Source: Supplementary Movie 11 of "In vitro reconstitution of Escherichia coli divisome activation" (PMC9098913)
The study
The authors put purified E. coli cell division proteins on glass-supported lipid bilayers (no cells) and use fluorescence microscopy to study how the membrane anchor FtsA, wild type or the mutant R286W, behaves with FtsZ filaments and the FtsN cytoplasmic peptide.

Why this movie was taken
It is part of a photobleaching assay of FtsA self-interaction and turnover. Wild-type FtsA carries either Cy5 (FRET acceptor, top row) or Cy3 (donor, bottom row), in equal amounts plus 20% unlabelled FtsA, with 1.25 µM unlabelled FtsZ. Columns, left to right: 0.1, 0.2, 0.4 and 0.8 µM FtsA. Both channels are grey. After a few pre-bleach frames, Cy5 is bleached in a rectangular region. Cy3 intensity there is the readout for FRET (close proximity of labelled FtsA); later Cy5 intensity is the readout for exchange and diffusion. One frame per second; the printed clock (min:s), in the first column only, runs from 00:00 to 01:14. Scale bars 5 µm. The bright spots are not identified.

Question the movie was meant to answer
How are the Cy5 and Cy3 signals distributed at each FtsA concentration, and how, if at all, does each change in and around the bleached region over time?

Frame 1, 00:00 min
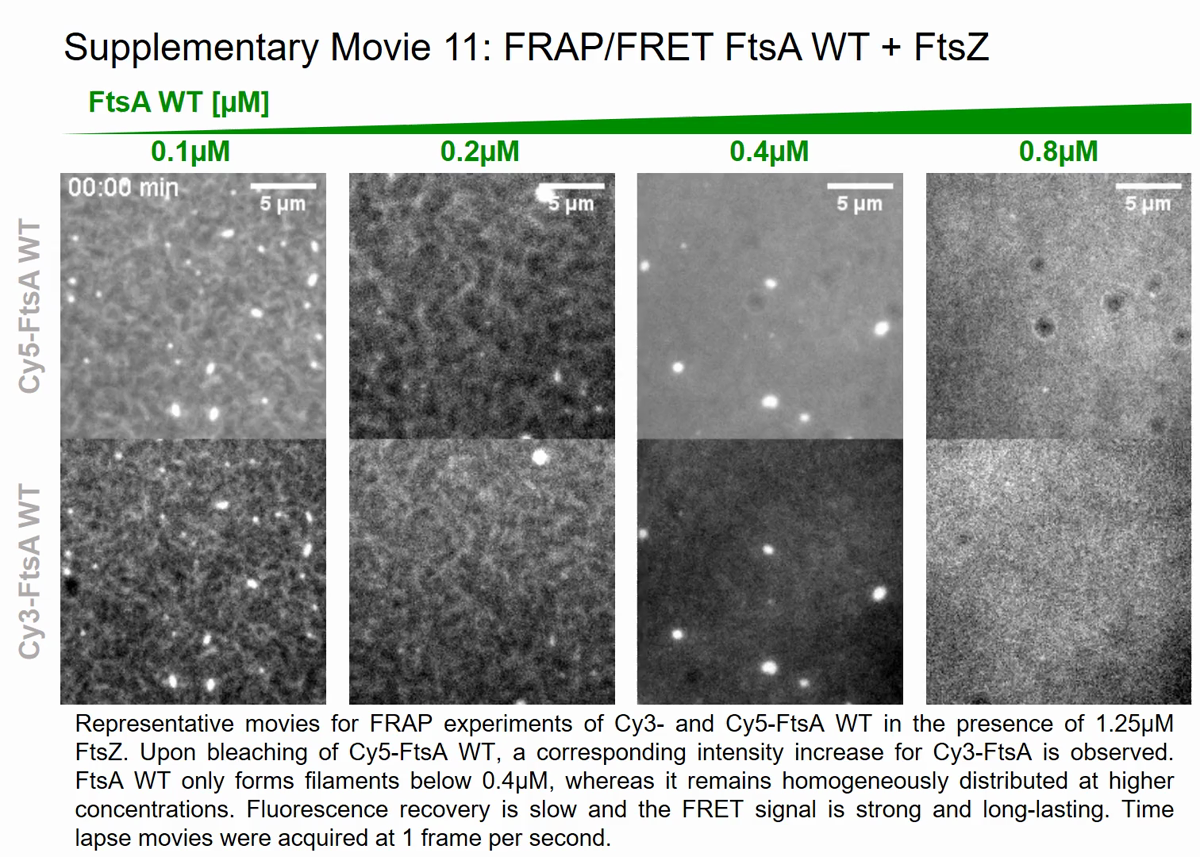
FtsA is the membrane anchor of the E. coli divisome: an actin-like protein that binds the bilayer through a C-terminal amphipathic helix and holds FtsZ filaments there by gripping FtsZ's C-terminal tail. With GTP, FtsZ filaments treadmill, and FtsA, which also binds itself, forms minirings about 20 nm across on lipid monolayers in its wild-type form [PMC5508204]. Here Cy3- and Cy5-FtsA share one membrane. Where the two dyes lie within a few nanometres, Cy3 passes energy to Cy5, so destroying Cy5 should brighten Cy3; the later return of Cy5 would report exchange with solution and lateral diffusion.

Nothing has been bleached yet. At 0.1 µM, FtsA follows a mesh of curved, interwoven strands in both channels, and at 0.2 µM a fainter version, presumably tracing unlabelled FtsZ bundles. At 0.4 and 0.8 µM FtsA is spread almost evenly. FtsZ is invisible here, but in the authors' companion movie with labelled FtsZ (Supplementary Movie 1) it still forms a filament mesh at these concentrations, so the even layer probably means that FtsA no longer copies FtsZ, perhaps because it outnumbers its FtsZ binding sites. Bright spots appear in both channels, possibly protein or lipid aggregates. Matching patterns show co-distribution only, not yet nanometre proximity, and brightness between columns may reflect display scaling.

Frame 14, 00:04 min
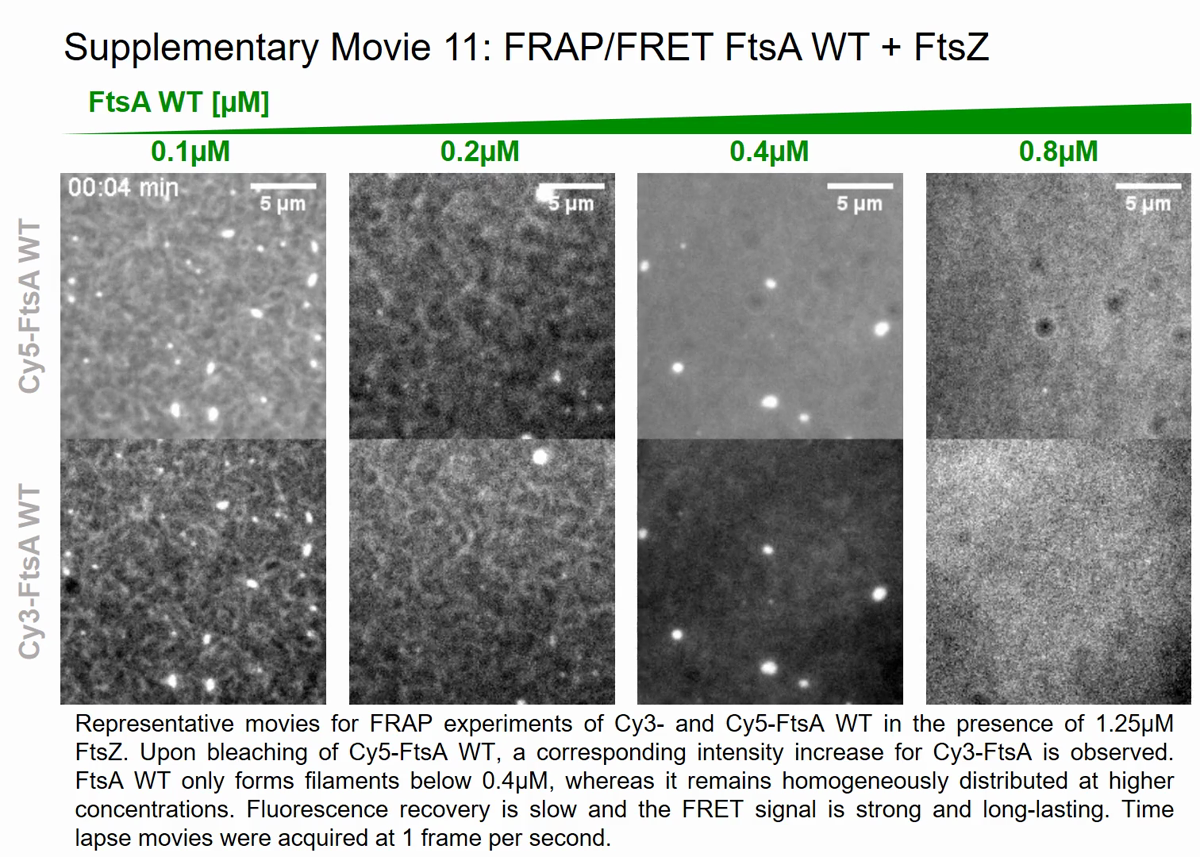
The system holds a steady state, still before the bleach: FtsA coverage and its split between mesh and even layer stay the same at every concentration, with no regional Cy5 loss or Cy3 gain.

Within that steady state, the strands at 0.1 µM, and more faintly at 0.2 µM, do not keep exactly the same paths. Individual curves blur or reappear in slightly different places over four seconds, while the mesh keeps its overall density. This fits FtsA riding on FtsZ filaments that treadmill and realign, though no single strand can be followed well enough to show direction. The bright spots stay put, so they are probably aggregates stuck to the membrane or glass, and the strand changes are not stage drift.

At 0.4 and 0.8 µM the FtsA layer looks unchanged, but molecules could move within a uniform layer without showing. Only the bleach can reveal that mobility, and whether the two labelled pools are close enough for FRET.

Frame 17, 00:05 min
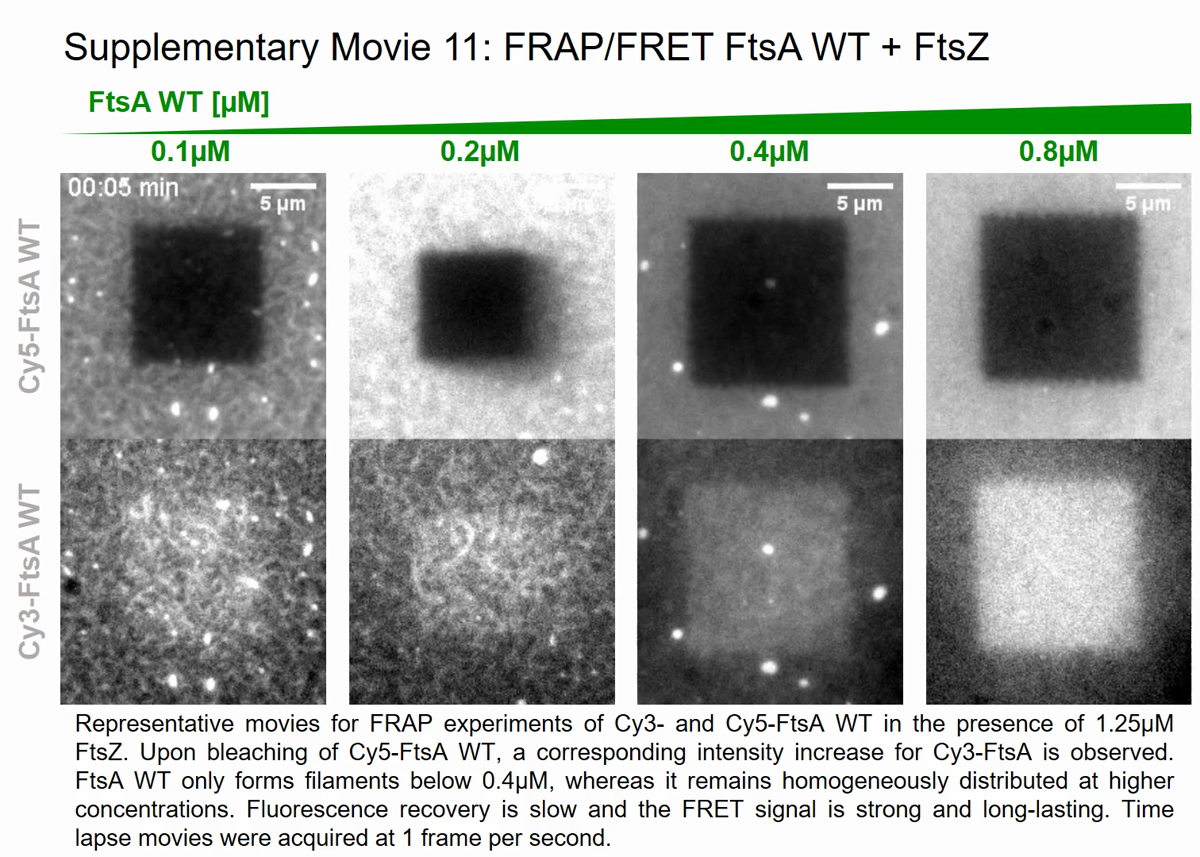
The Cy5 acceptors in a rectangle have just been destroyed, and Cy3-FtsA brightens in the same rectangle at all four concentrations. Cy3-FtsA was therefore losing energy to neighbouring Cy5-FtsA, so wild-type molecules sit within nanometres of each other, consistent with self-association. Because the gain stays within the bleached area, a focus or brightness change cannot explain it, though crowding might contribute, or a Cy5 photoproduct, since some red dyes convert to shorter-wavelength emitters when bleached [PMC11543600].

At 0.1 and 0.2 µM the Cy3 gain is patchy and picks out curved strands, so FtsA molecules are close together along the filament pattern. At 0.4 and 0.8 µM it fills the rectangle evenly: FtsA is also within FRET range without visible filaments. The display is rescaled at the bleach, which is why the surrounding Cy5 jumps in brightness at 0.2 and 0.8 µM and the surrounding Cy3 darkens at 0.8 µM; those shifts are not FtsA binding or leaving.

The mostly sharp Cy5 borders show little mixing so far. The one-sided soft border at 0.2 µM probably reflects uneven bleaching, since diffusion should blur every side. At 0.4 µM an aggregate inside the rectangle loses roughly half its Cy5 but keeps Cy3, consistent with both labelled FtsA pools being present in it.

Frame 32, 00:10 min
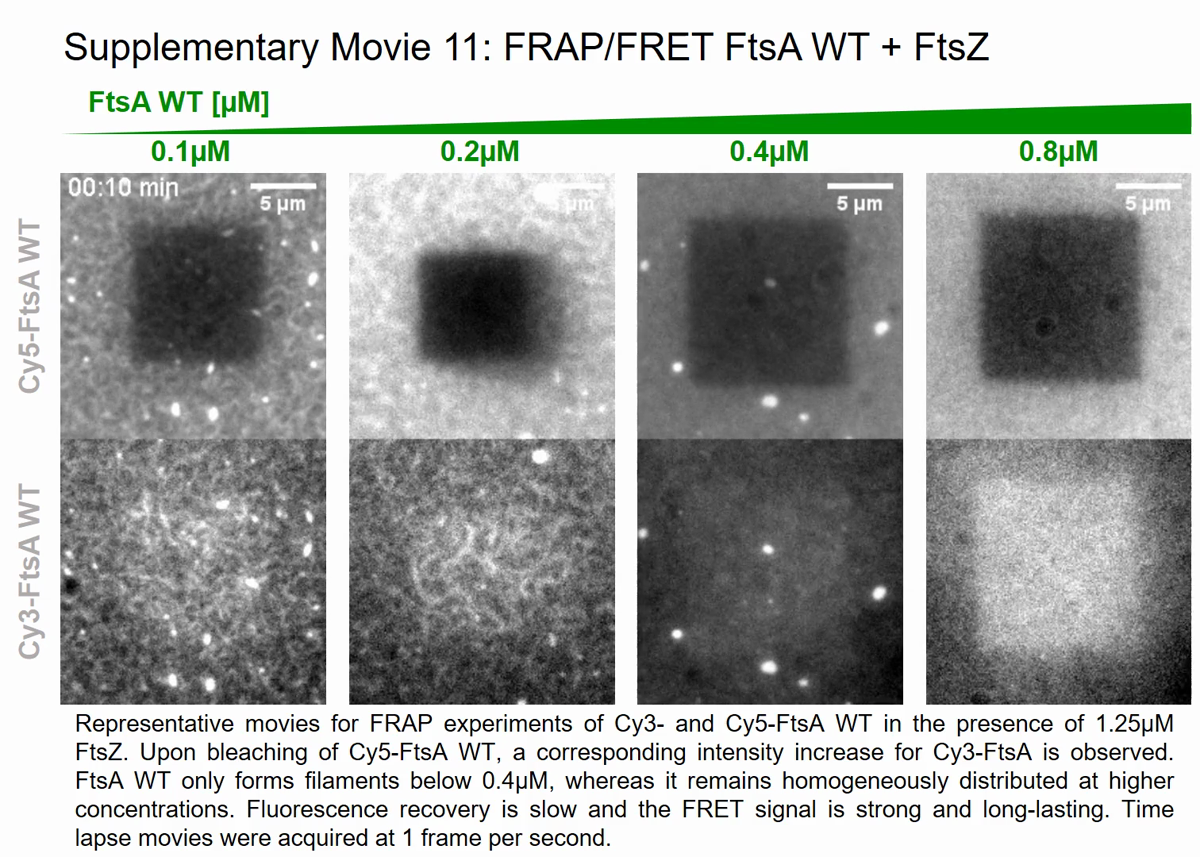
Fresh acceptor has begun to return to the bleached FtsA layer at a different pace in each column. Five seconds after the bleach about a third of the Cy5 deficit has filled at 0.4 µM, a quarter at 0.1 µM and only about a tenth at 0.2 µM. At 0.8 µM the return is hidden by a changing display contrast, but judged against the surrounding layer it is close to that at 0.4 µM. At 0.4 and 0.8 µM the interior fills together behind borders that stay sharp, which fits unbleached Cy5-FtsA binding from solution better than lateral diffusion, which would fill from the edges; some Cy5 reviving from a reversible dark state could look the same.

Cy3-FtsA gives back its gain in the same order: about 60% at 0.4 µM, half at 0.8 µM, a third at 0.1 µM and 15% at 0.2 µM. New acceptors should quench it in this way. At 0.4 and 0.8 µM Cy3 falls faster than Cy5 returns, probably because in a dense layer one new acceptor can quench several donors, though a fading photoproduct is also possible. Cy3 bleaching is a small part, since the surrounding Cy3 dims by under a tenth.

At 0.2 µM the bright hooked Cy3 strand bends and joins a branch but remains in place, so these strands persist over the five seconds.

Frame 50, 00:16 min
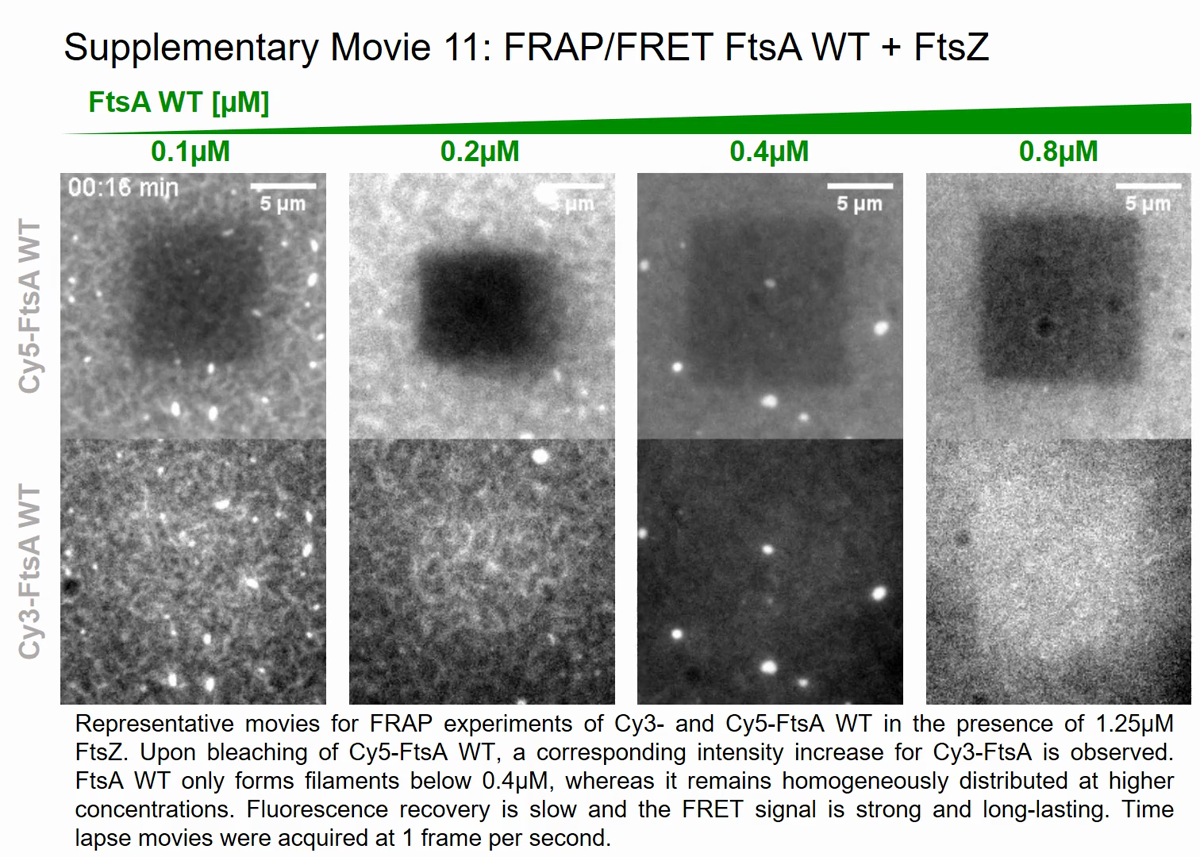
Acceptor-labelled FtsA keeps returning. Eleven seconds after the bleach the Cy5 deficit is about 60% filled at both 0.4 and 0.8 µM, 40% at 0.1 µM and only a quarter at 0.2 µM; the stretched display makes the 0.2 and 0.8 µM rectangles look darker than that. At 0.4 and 0.8 µM the borders hardly broaden and no edge advances inward, which still favours exchange with solution over lateral mixing, perhaps because FtsA self-association or crowding holds molecules in place. Along the filament meshes at 0.1 and 0.2 µM the borders do soften (at 0.2 µM from about 0.8 to 1.1 µm), so slow local movement adds to exchange there.

Cy3-FtsA keeps about 70% of its gain at 0.2 µM and half at 0.1 µM, close to the acceptor still missing. It keeps only about a quarter at 0.8 µM and 15% at 0.4 µM. The dense layers therefore requench ahead of Cy5 return, as expected if each donor has several acceptor neighbours and few are enough to quench it; Cy3 bleaching and a photoproduct may add to this.

At 0.2 µM the main Cy3 curves seen just after the bleach are still recognizable, bent but not replaced, within the acceptor-poor area.

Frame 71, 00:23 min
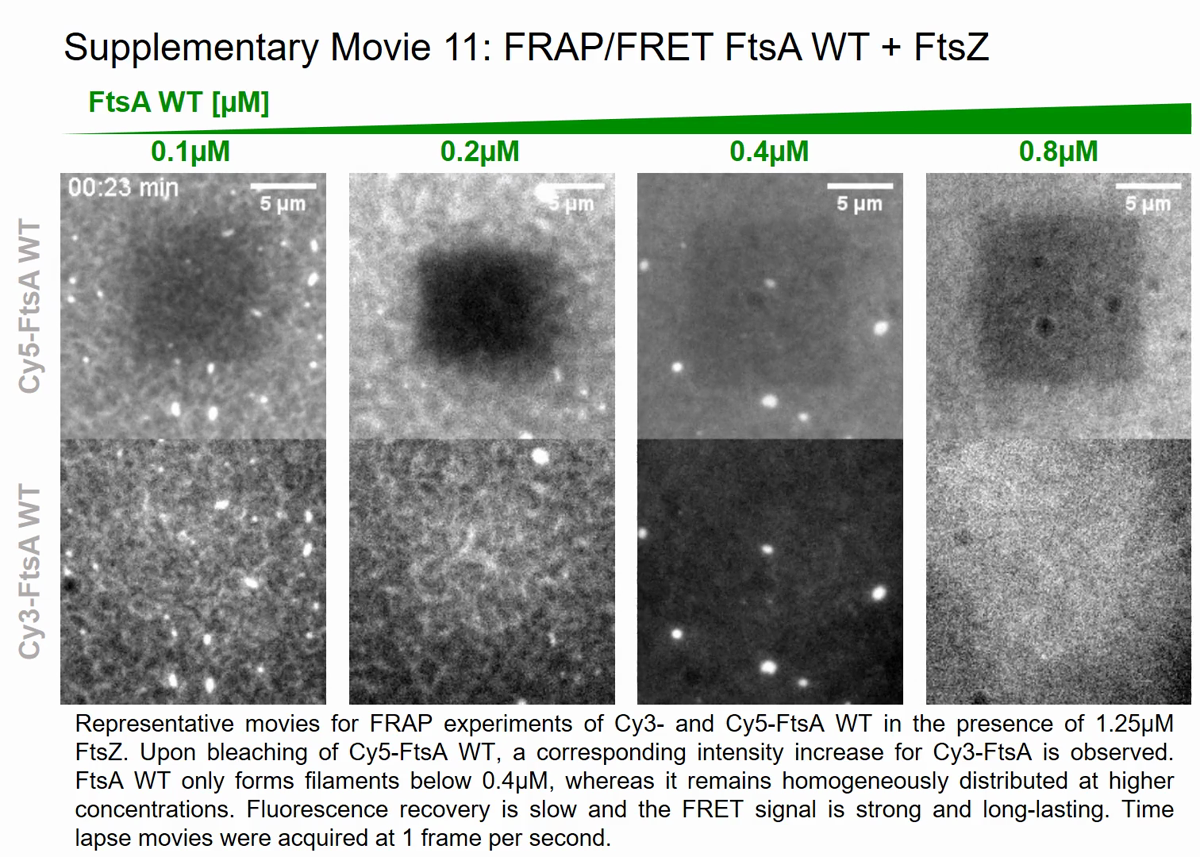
Acceptor-labelled FtsA keeps replacing the bleached pool over tens of seconds, with a different extent in each column. Eighteen seconds after the bleach, Cy5 has filled about three quarters of its deficit at 0.4 and 0.8 µM, just over half at 0.1 µM and a little over a third at 0.2 µM. The even layers therefore exchange faster than the meshes in these examples, and 0.2 µM is slowest, so recovery does not simply follow FtsA concentration. At 0.8 µM the interior rises together behind a still recognizable border, which continues to favour exchange with solution over long-range diffusion. The small haloed dark sites there were present in Cy5 before the bleach and have no counterpart in Cy3-FtsA, so they are probably optical rather than gaps in the FtsA layer.

Cy3-FtsA has lost its gain at 0.4 µM and about 90% of it at 0.8 µM, still ahead of the acceptor return, as when a few acceptors are enough to quench a crowded donor. At 0.1 µM about a third of the gain remains and at 0.2 µM about 60%, close to the acceptor still missing. At 0.2 µM it still lies along curved strands, as expected if donors there stay short of acceptors while the filament pattern slowly bends and shifts.

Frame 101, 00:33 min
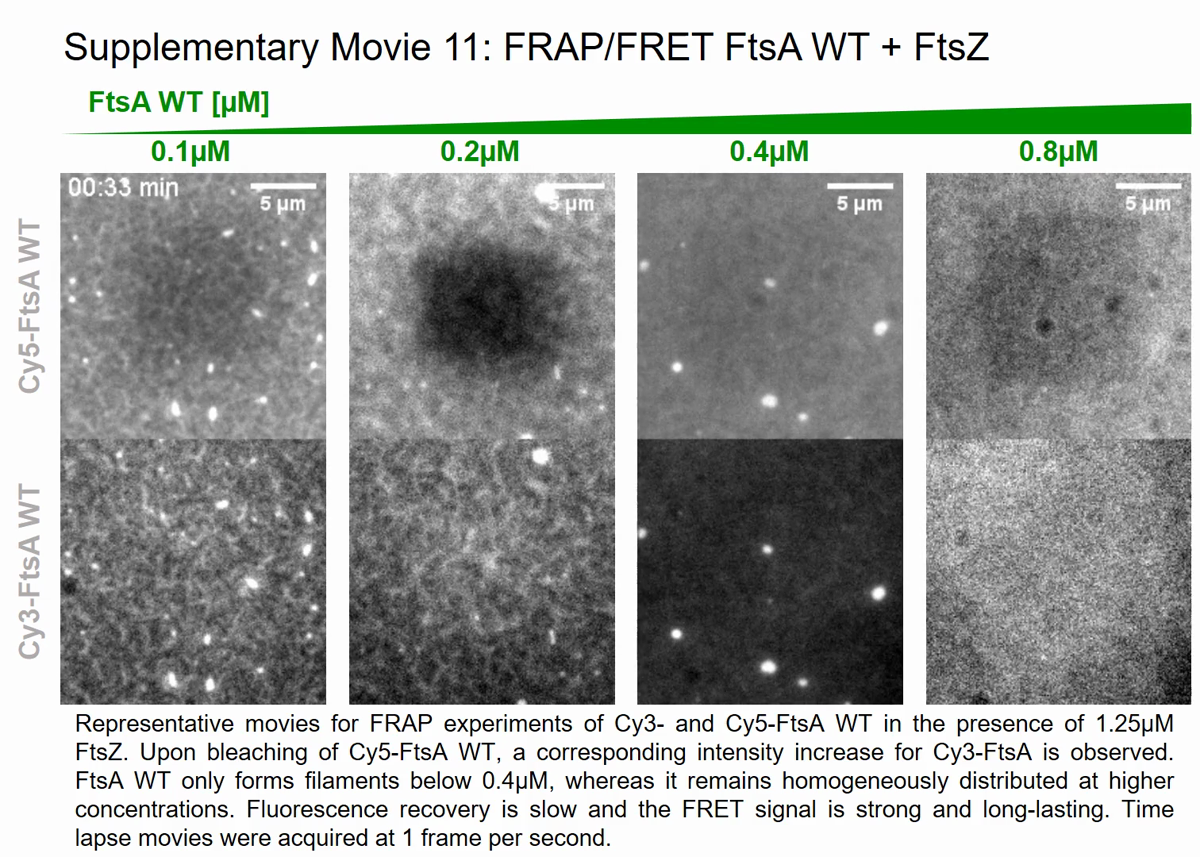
The bleached FtsA layer continues its acceptor replacement. Twenty-eight seconds after the bleach the Cy5 deficit is almost 90% filled at 0.4 µM, about 85% at 0.8 µM and 70% at 0.1 µM. At 0.2 µM it is about half filled, although the stretched contrast keeps the core looking dark. There the border has also softened further and the corners look rounder, so short-range lateral movement or strand remodelling adds to exchange with solution, while the core rises as well, which points to FtsA arriving from solution.

At 0.4 µM the aggregate inside the rectangle has regained most of its Cy5, to about four fifths of its former brightness relative to unbleached aggregates, so its FtsA exchanges too, with a remainder lagging behind the surrounding layer.

Cy3-FtsA at 0.2 µM keeps about half its gain, matching the acceptor still missing, as its strands slowly take new paths. At 0.1 µM about a fifth remains. At 0.8 µM no Cy3 rectangle can be distinguished while a shallow Cy5 deficit is left; in so dense a layer the acceptors already returned are probably enough to quench nearly all donors, with some Cy3 bleaching possible.

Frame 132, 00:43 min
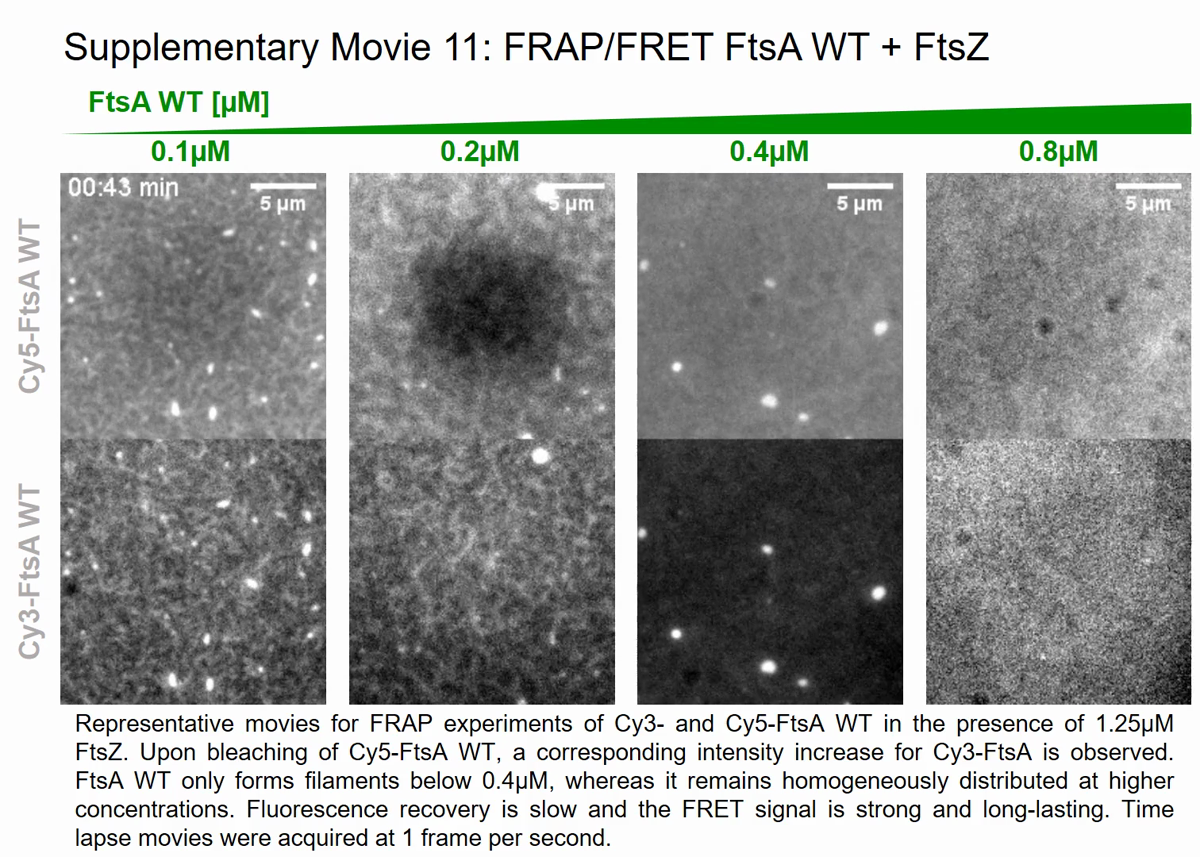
Acceptor-labelled FtsA keeps replacing the bleached pool, and at 0.8 µM the Cy5 deficit has become shallow and its border hard to trace: about a tenth of it is left. The whole field also brightens and flickers there, so only the contrast with the surroundings counts as recovery, and that contrast shrinks smoothly through the flicker. At 0.1 µM about a fifth of the deficit remains, and at 0.4 µM under a tenth. The aggregate at 0.4 µM stays slightly short of Cy5 compared with unbleached aggregates, so a minor part of its FtsA probably exchanges slowly.

At 0.2 µM about 40% of the deficit remains. Its edge becomes ragged, with Cy5 strands and gaps interrupting the former straight border, which supports local strand remodelling or short-range FtsA movement at the margin, while the core keeps rising slowly. Cy3-FtsA keeps a similar share of its gain over this area, now diffuse. The area was almost as bright as its surroundings before the bleach, so uneven illumination does not account for the excess, and persistent donor dequenching where acceptors are scarce is the likeliest reading.

